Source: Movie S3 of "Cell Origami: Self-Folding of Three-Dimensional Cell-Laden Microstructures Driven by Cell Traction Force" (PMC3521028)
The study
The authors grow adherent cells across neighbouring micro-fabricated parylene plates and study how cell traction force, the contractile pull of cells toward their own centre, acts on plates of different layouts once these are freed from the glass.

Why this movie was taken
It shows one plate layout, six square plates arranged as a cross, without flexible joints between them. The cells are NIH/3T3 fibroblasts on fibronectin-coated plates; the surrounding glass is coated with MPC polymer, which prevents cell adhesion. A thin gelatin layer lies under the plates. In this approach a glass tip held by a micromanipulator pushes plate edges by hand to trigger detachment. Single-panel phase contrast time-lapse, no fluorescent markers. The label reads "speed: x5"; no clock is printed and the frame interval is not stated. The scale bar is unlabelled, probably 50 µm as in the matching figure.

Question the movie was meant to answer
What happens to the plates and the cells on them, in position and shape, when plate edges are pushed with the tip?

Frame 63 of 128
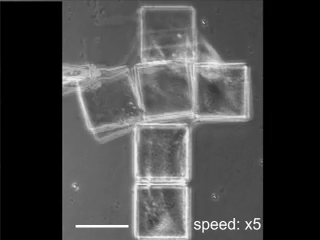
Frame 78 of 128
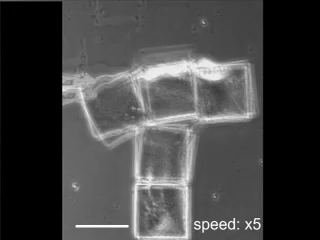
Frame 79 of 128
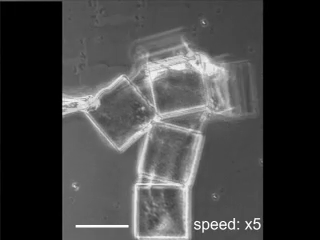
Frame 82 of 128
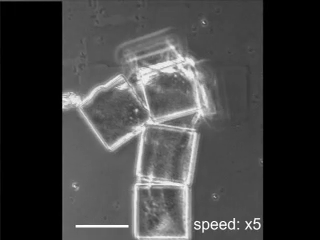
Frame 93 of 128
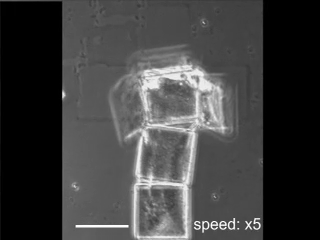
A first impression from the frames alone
Plates appear to fold only once their seam is back in register, as if in-plane misalignment locks the cell hinge. Seen: the short-arm plate stays tilted in-plane and flat from about frame 49 to 62, then looks nearly upright in blended frame 63 as folding starts. The pushed side arm stays flat while swivelled (79-84) and folds as its wedge narrows (88-91). The central plate stays flat while a wedge separates it from the upper lower-arm plate (79-98), and lifts at 101-102 as that wedge closes. The seam to the end plate also looks straighter by 109, when the last plate is tilting. Inference: a skewed seam may put the cells' pull on a single corner, so it turns the plate in-plane first, and an even hinge line and lifting torque form only when the edges run parallel. This would make alignment a second gate besides detachment, and would explain what a flexible joint adds. Counter-evidence: the short arm was near register at 37-40 and did not fold, so alignment cannot be sufficient; residual gelatin hold is also needed. Closing and lifting could also both result from the same contraction.

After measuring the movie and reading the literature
One crooked plate still started to fold
Plates pulled by cells usually straighten against their neighbour around the time they fold, but one of them measurably began to lift while its seam was still about 20 degrees open, so straightening is not a strictly required first step.

Fibroblasts bridging neighbouring plates act as the hinge, and the first reader proposed that this hinge works only once the two edges run parallel. The test that would settle it, plates freed chemically at set angles without a tip, is not available in these movies. What they can do is check the order of events, and there the strict version fails in one clear case.

The pushed side arm lies flat for frames 64-77 with a wedge of 6-12 degrees. After a second push the wedge is about 20 degrees and the tip withdraws. From 85 to 87 the outer edge blurs (0.127 to 0.052, from 0.174 at 84) while a reference edge does not. It also moves inward 2.5 then 4.5 pixels while the inner edge moves 0 then 0.5, so the plate is tilting up, not sliding. The wedge is still about 20 degrees. The exact angle is uncertain, since inner-edge fits read about 30 degrees and lower-edge fits 6-15. The main swing and the closing of the wedge then coincide at 90-91.

That is one of four named seams. The central plate and the upper lower-arm plate straighten in the same frames as they rise, so order is unresolved. The short arm looks upright in frame 63 only relative to the image: its neighbour had rotated, and the misfit is not shown to shrink, though one noisy edge would allow it. Earlier it lay near register and flat.

Movie S1 leans the other way. All three pairs lifted near register, and two had first lain skewed and flat. But renewed tip contact accompanies every lift, and the third pair waited near register until the tip left. The exception seen here is therefore not repeated, and S4-S6 offer no clear skewed seam.

The source paper already gives the main sequence: cells drag the plate to contact, then pull on its upper face turns it up. It does not discuss in-plane skew in what I read, nor do the passages returned from two related papers.

Seen: seams usually straighten around folding, and one plate began to lift while open. Inferred: lifting is timed by release of the remaining hold, with corner contact enough to start. Untested: whether skew slows the large swing, a softer version of the reader's idea that these movies do not exclude.

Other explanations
A. Alignment as a strict gate: about 5%. For: S1 pairs 1-2 and two seams here. Against: side-arm onset at about 20 deg (1 seam).
B. Alignment as a soft aid (skew allows a start but slows or limits the large swing): about 25%. For: side arm's main swing at 90-91 coincides with closure; S1 pairs 1-2. Against: closing and swinging are simultaneous, and release is confounded in all 3 S1 pairs. Not excluded.
C. Artefact of blended frames, focus or in-plane sliding for the side-arm onset: about 3%. Many frames are blends, but the outer edge moves 2.5-4.5 px while the inner edge moves 0-0.5 px, and reference edges stay sharp.

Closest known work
Nearest: PMC3521028 (source, opened). Same: drag until contact, then rotation about the contacted edge. Different: no treatment of in-plane skew. What is left as new is only one side-arm seam that starts to lift while open.
PMC5852161 (opened, keyword passages): NIH/3T3 hinges on dodecahedron plates freed by alginate lyase; passages returned have no skew analysis.
PMC6710780 (opened, keyword passages): finite-element cell folding a plate with a flexible joint; passages returned concern fold angle.
PMC4598810, PMC6190098 (abstracts only): capillary self-alignment of chips, another force, no folding. Searches 25-27, 33, 34 returned no paper on misaligned cell hinges; that is a limited search.

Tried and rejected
First ridge tracker slipped onto neighbouring edges (end-plate seam lines merged; arm outer edge lost after 89); replaced by seeded per-point fits. Lower-edge angles (-5 to 15 deg) and inner-edge angles (about 30 deg at 83-89) disagree with outer-edge angles; reported as uncertainty. Absolute lift angle not computed because ghost bands make the outer edge ambiguous. Some S1 edge fits are weak (scores 0.01-0.05), so those angles are approximate. In-plane sliding tested as a rival and rejected for 85-87.

